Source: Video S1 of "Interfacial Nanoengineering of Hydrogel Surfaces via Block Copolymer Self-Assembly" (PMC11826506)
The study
The authors attach poly(glycidyl ether) (PGE) block copolymer brushes to the surface of water-swollen hydrogels, fix them with UV light, and test how the coated surfaces interact with water, proteins, small molecules and cells. The PGE brush is temperature-sensitive in water, with a cloud point of about 20 °C.

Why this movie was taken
It is part of the test of whether the brush layer still responds to temperature when it sits on a gel. Human dermal fibroblasts were grown at 37 °C to a confluent layer on a culture dish carrying a thin PHPA hydrogel topped with the densest PGE brush (bilayer B4). The dish was then placed at room temperature, with no enzyme and no change of medium. The view is of the outer area of the dish. The cells are unlabelled; the image is greyscale transmitted light (the paper uses phase contrast for its cell images). Single panel, 19 frames; no clock or scale bar is visible, and frame interval and scale are not stated.

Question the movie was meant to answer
How does the fibroblast layer in the outer area of the dish behave over time once the temperature is lowered?

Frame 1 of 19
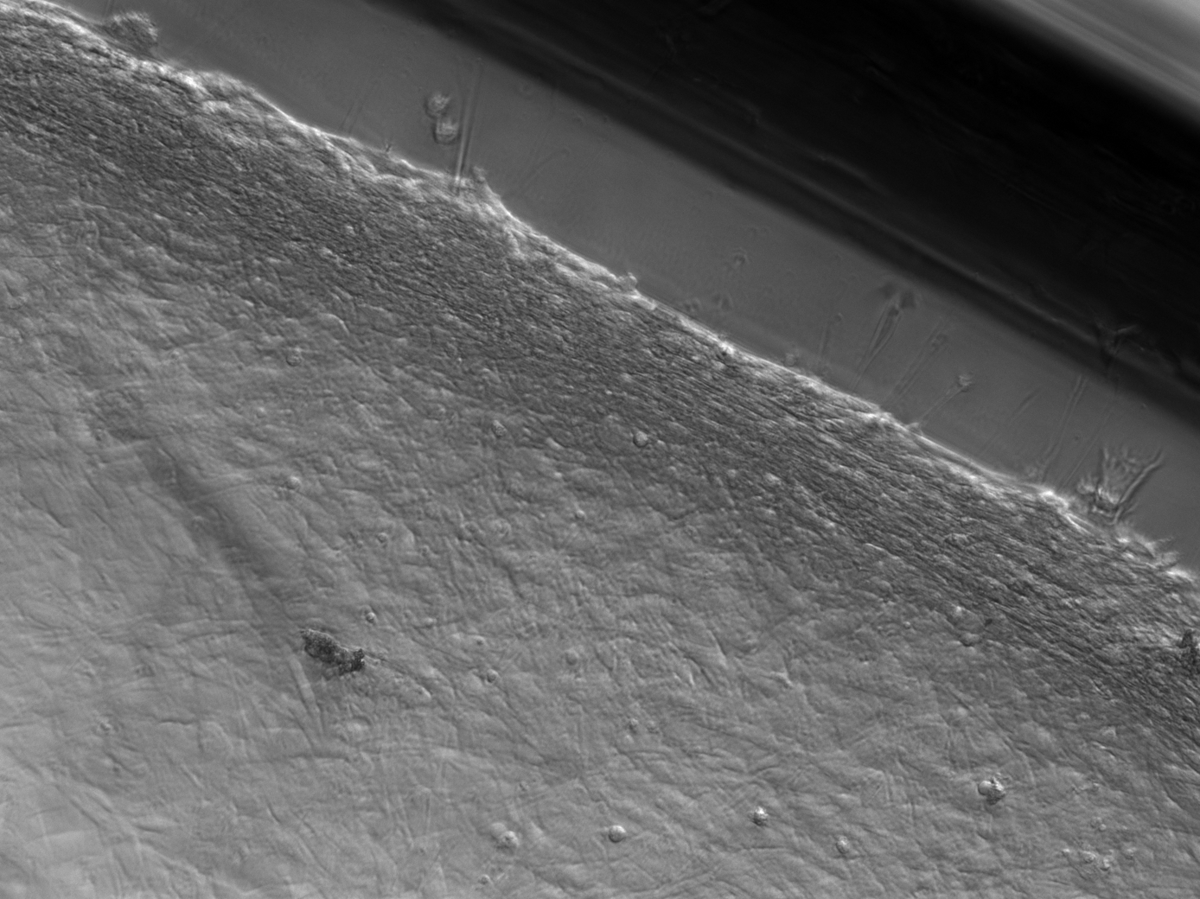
Dermal fibroblasts have formed a continuous sheet over the brush-coated gel. In such cultures generally, integrins hold cells to adsorbed proteins such as fibronectin, while cadherin contacts and secreted matrix join the cells to each other. Actomyosin keeps the sheet under tension, so it stays spread only while its anchorage resists that pull. At 37 °C the PGE brush should be dehydrated and collapsed, allowing protein and cell attachment; cooling toward its cloud point of about 20 °C should hydrate it and weaken that anchorage. With no enzyme added, the experiment asks whether the sheet then releases with its cell-cell and matrix links intact.

The sheet still covers most of the field, with thin, elongated cells in its interior, but it already ends in a free margin short of what is probably the dish wall. The margin is bright, suggesting a thickened or lifted edge, and behind it cells are packed into a dense band aligned along the border, as expected if tension has drawn the edge inward. Isolated cells and thin processes remain in the bare strip, many pointing across it, probably left behind during retraction. Release has therefore probably begun, although one frame cannot exclude a gap that was never fully covered.

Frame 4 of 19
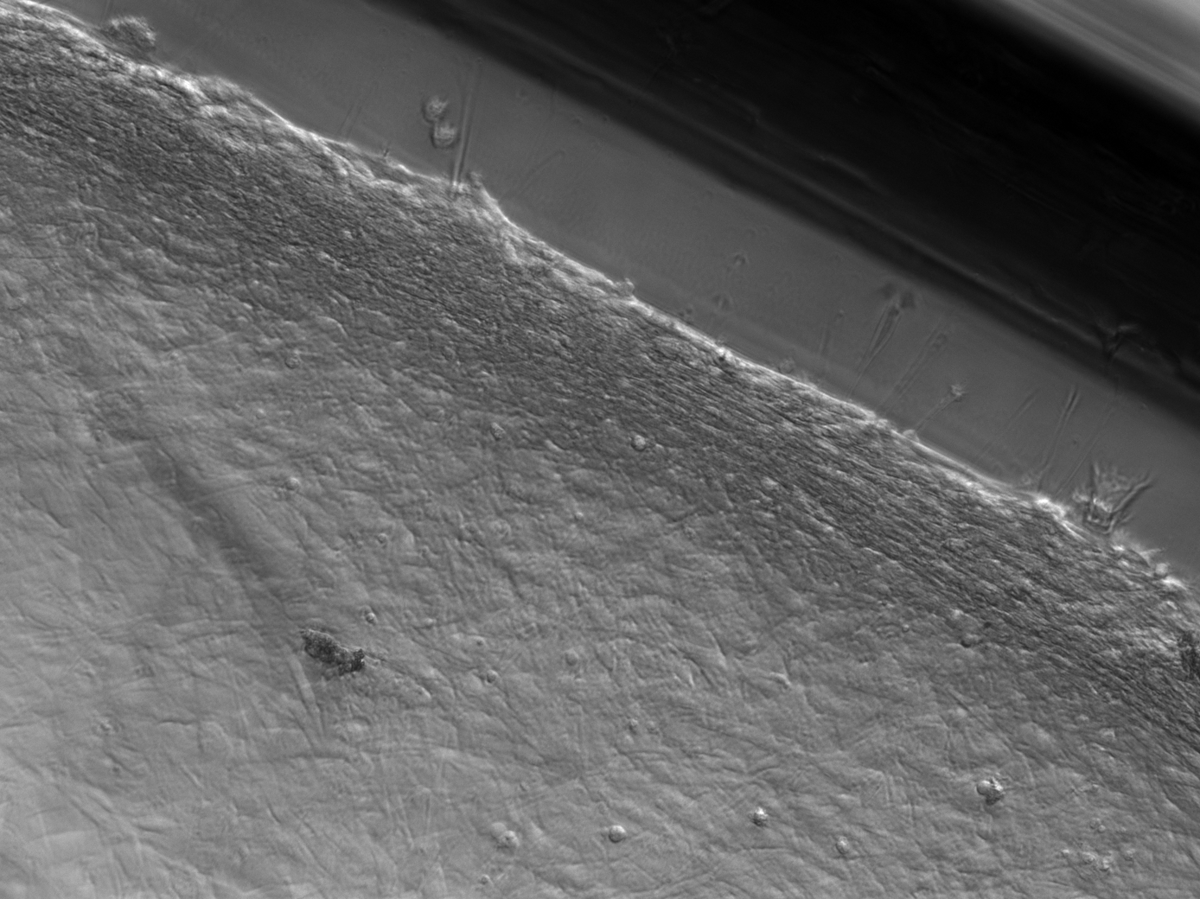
The sheet is still pulling inward at its rim, slowly, while its interior stays put. The free margin has crept a short way away from the wall, most clearly where the spiky cell cluster sits, and that cluster has moved inward with it. Rounded cells and debris deeper in the layer hold their positions, so this is local retraction rather than drift of the dish, and the earlier suggestion that release had begun now has direct support.

Because the edge moves and the interior does not, the border band must take up the shortening, and its aligned cells look slightly denser. Probably actomyosin tension is overcoming adhesion at the margin first, where no neighbours pull outward. In the bare strip, one rounded cell on a thin process has been drawn toward the sheet, whereas other residues stay fixed, so attachment there is uneven. The margin remains continuous, as expected if cell-cell and matrix links are holding. Brush hydration is the likely trigger, but cannot be seen here.

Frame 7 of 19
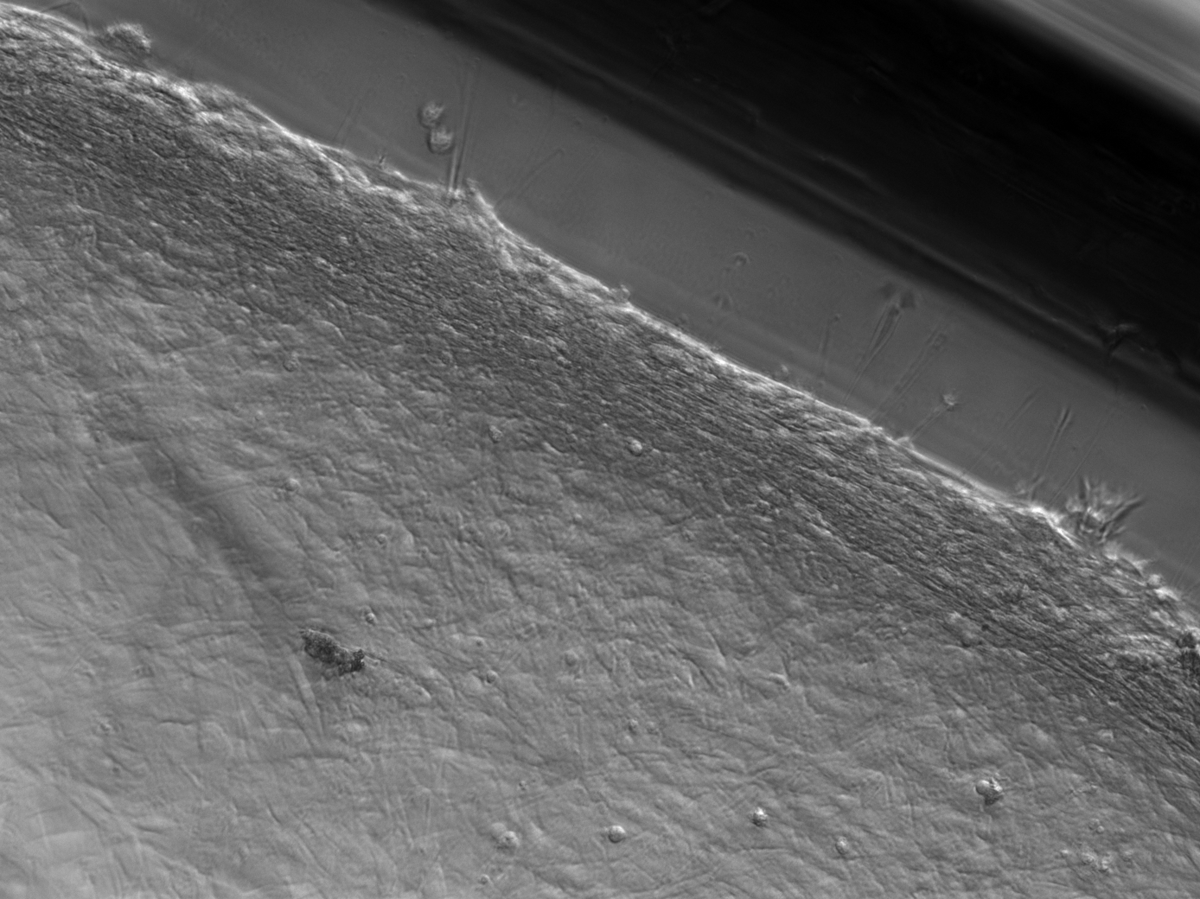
The sheet continues to contract slowly from its rim, and the border now shows how the shortening is shared out. The free margin and its spiky cluster have moved furthest inward, a rounded cell near the inner side of the aligned band has shifted only slightly, and cells and debris deeper in the layer have barely moved. Displacement therefore fades over the band's width, as expected if contractile tension is carried between linked cells while deeper anchorage still resists it. The border is being compacted rather than the whole layer sliding.

The steady creep, without a sudden jump, suggests that attachments yield progressively under load. The rounded cell on its process has kept pace with the cluster, and a pair of rounded cells much farther along the rim has moved about half as far, in step with the slower margin there. Both are probably pulled through processes or matrix strands, while residues closer to the wall stay put. The margin shows no tear. Weakening of adhesion by brush hydration fits this, but continued cell contractility alone could also contribute.

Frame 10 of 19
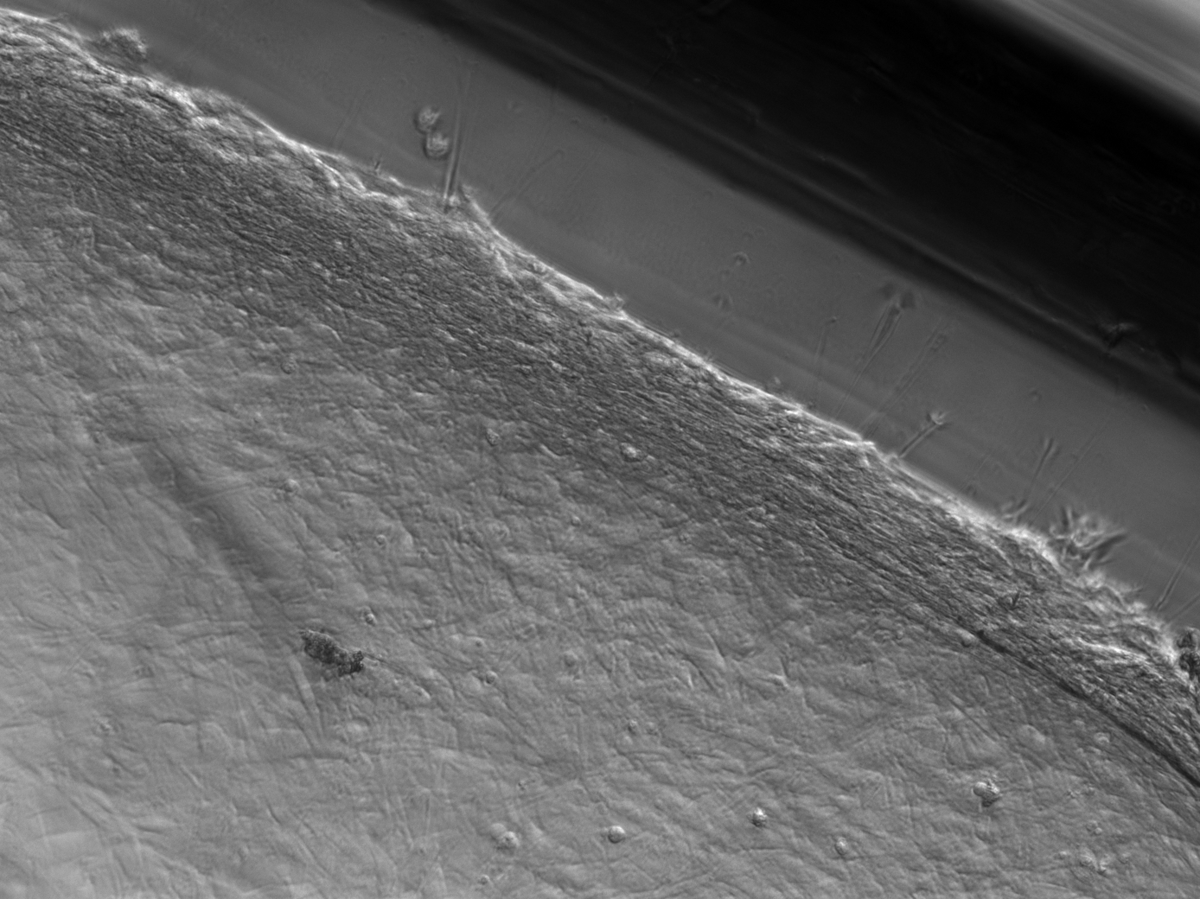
The border of the sheet is beginning to buckle along its inner side, so the shortening that was spread smoothly across the band is now becoming concentrated at a crease. Where retraction is fastest, around the spiky cluster, the diffuse transition between band and interior sharpens into a narrow dark line that darkens and lengthens along the border. The cells just inside it shift only slightly and no bare gel opens there, so a fold or step fits better than a tear. Probably the band has largely lost its anchorage and is lifting or curling against cells that still hold, with the crease near that adhesion boundary; unlabelled optics cannot confirm the height.

Release is uneven along the rim: the margin farther from the cluster moves much less. As the fast part withdraws, it exposes a thin strand still reaching into the bare strip, suggesting that some attachments outlast the retreat. The margin remains continuous, so the links within the sheet are still carrying the load.

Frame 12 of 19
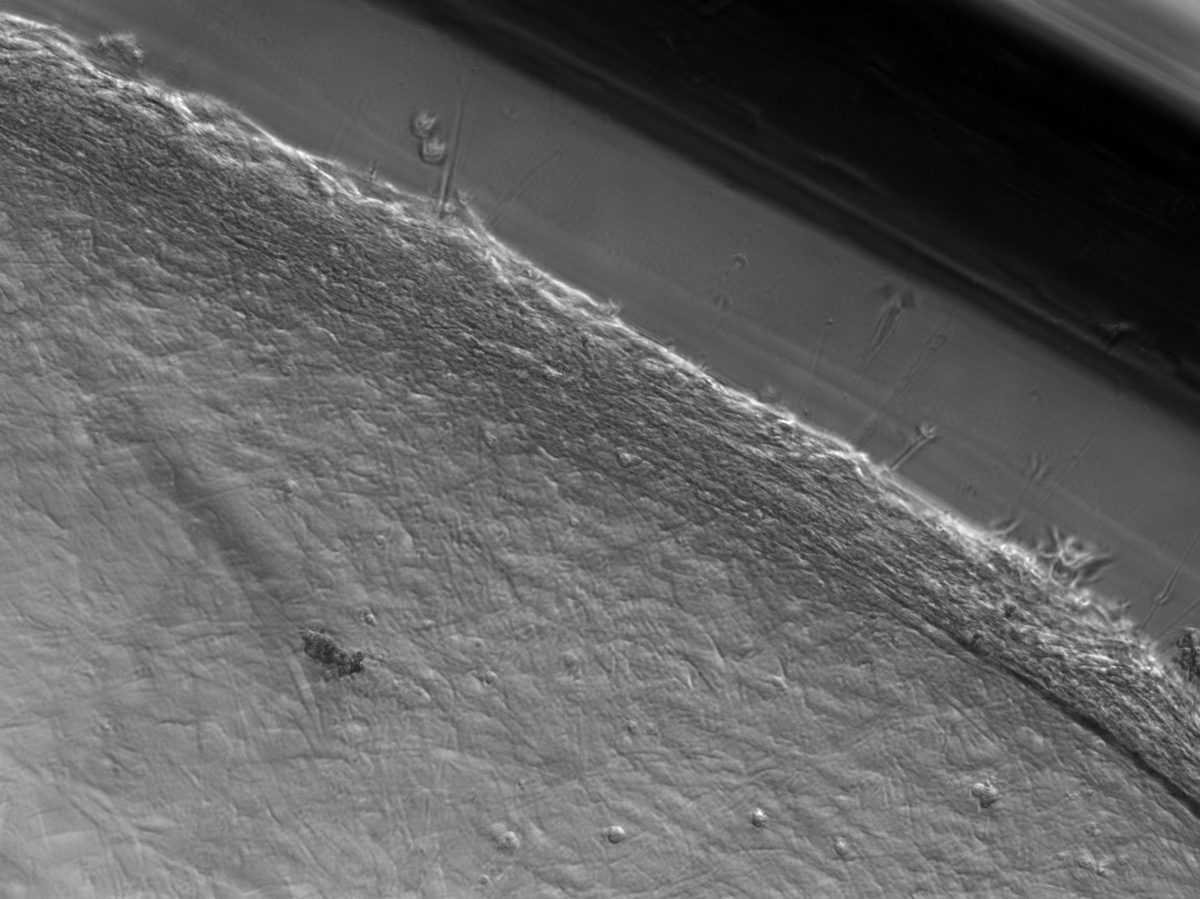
The detached border now seems to be riding over the cells behind it, so retraction near the spiky cluster has passed from compaction to folding. The free margin and the crease advance inward together by similar distances, while cells a little deeper stay almost still, so this part of the band is being displaced largely as a unit. A rounded cell that lay just inside the crease is met by the advancing line and can no longer be seen, most likely covered by the overhanging band. That strengthens the fold reading over a tear, and corrects the idea of a crease held at a fixed adhesion boundary: it is a moving front.

The crease also darkens and lengthens along the border toward slower regions, so neighbouring cells are probably being drawn into the fold through their linked contacts and matrix. Actomyosin tension pulling a poorly anchored band against a still-attached interior would explain this. Whether the covered interior is also losing adhesion cannot be seen.

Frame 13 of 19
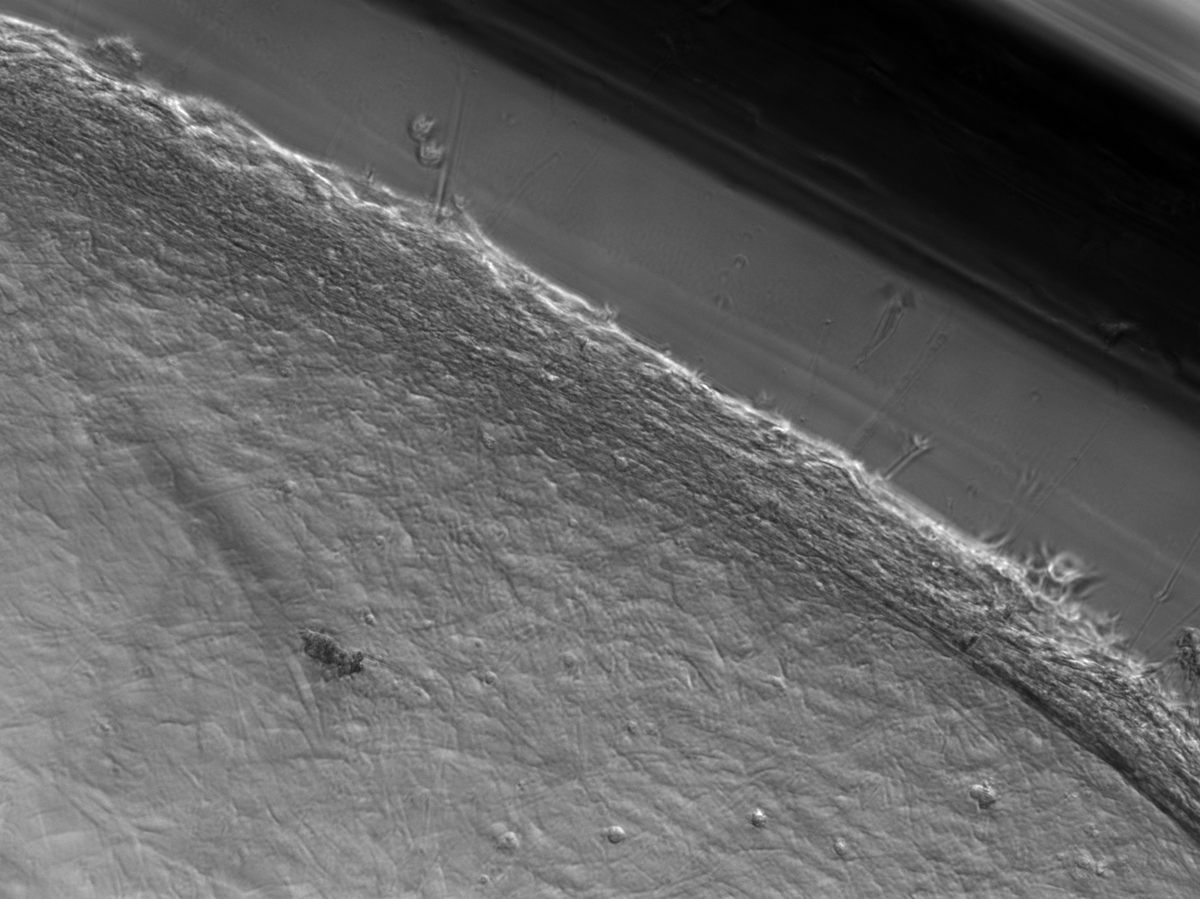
The fold is deepening and spreading along the border, but different stages of release coexist along it. In the fastest-retracting part, beyond the spiky cluster, the inner crease advances again over nearly stationary cells and its dark zone broadens, as expected if more of the band has lifted or rolled over. Near the crease's tapering end, specks in the band shift little while the margin outside them moves clearly inward, so that part is still being compacted. The earlier description of the band moving as a unit therefore applies only to the more advanced part.

The slower margin between the cluster and the thin strand has also crept inward, so retraction is not confined to one site. Probably each folding segment pulls on its neighbours through cell contacts and matrix until their weaker attachments yield. The edge stays continuous. Cells deeper in the layer hold position, so they probably remain anchored, despite presumably experiencing the same cooling.

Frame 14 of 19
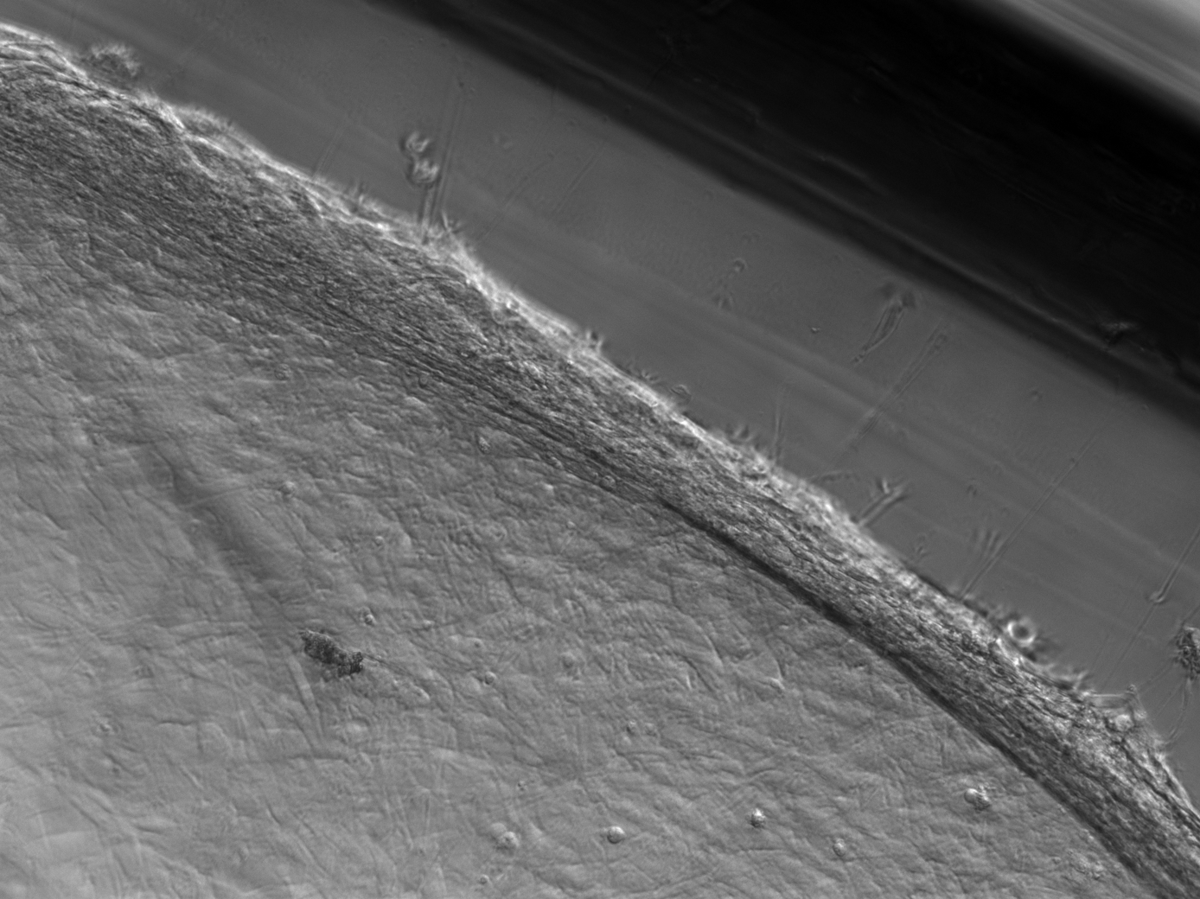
The border is now detaching quickly along its length as the fold spreads into segments that were only being compacted one frame ago. The sharp dark crease has lengthened well past its former tapering end, beyond the rounded cell on its forked process and toward the distant pair of rounded cells, and replaces the diffuse inner side of the band there. Around the spiky cluster, margin and crease move inward together over cells that barely shift. If frames are evenly spaced, a creep that had already been gathering speed near the cluster now gives way to a step about three to five times larger, even along the slower rim. Each freed segment probably passes its load through cell contacts and matrix to neighbours whose attachments, weakened by cooling, then fail in turn.

The margin has lost its crisp outline and the cluster's splayed processes have drawn in around a blurred round cell, as expected if the rim is rising out of focus and curling. The forked process is dragged inward with the sheet, while a long, fine strand exposed nearby still spans the bare gel, straight and apparently under load. The band stays untorn.

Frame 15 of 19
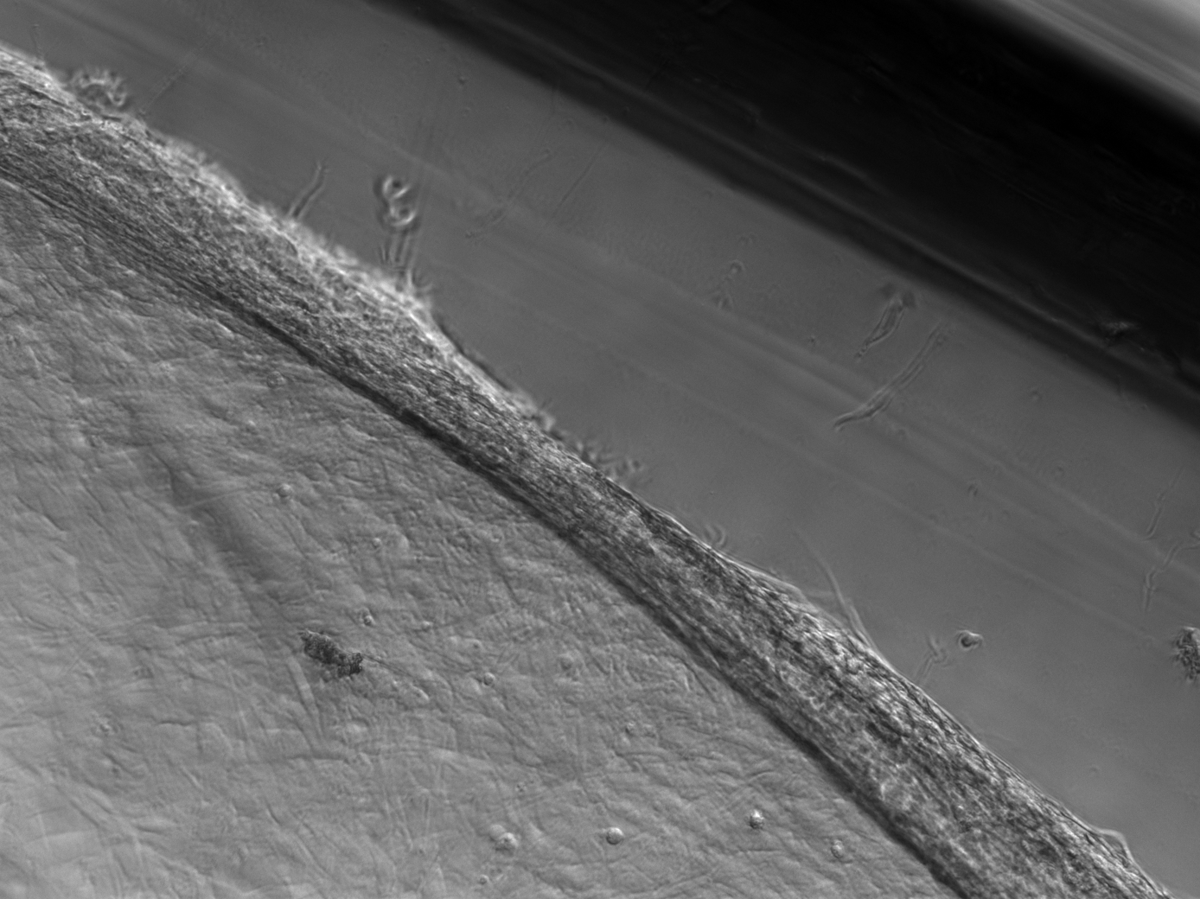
Release has now swept along the whole visible rim, and the border is peeling back as one continuous strip. The crease extends into the far, slower part, where the band's inner side was still diffuse, and the band there narrows abruptly. The advancing fold has covered rounded cells near the old crease, while cells and debris deeper in the layer stay in place, so a lifted border is again passing over a still-anchored interior.

Around the former spiky cluster, the sheet has retreated furthest, leaving a rounded cell lagging outside it. The margin there is smoother and sharper, probably because the original edge has rolled over and a fold now forms the outline.

Straight strands in the bare strip have become shorter and wavy, as expected when loaded processes or matrix tethers detach and recoil. Losing these tethers would leave contraction less opposed, but the rim had already sped up while most of them were still straight, so their failure may be a result of the retreat as much as a cause. The paired rounded cells are still dragged along, and the band remains untorn.

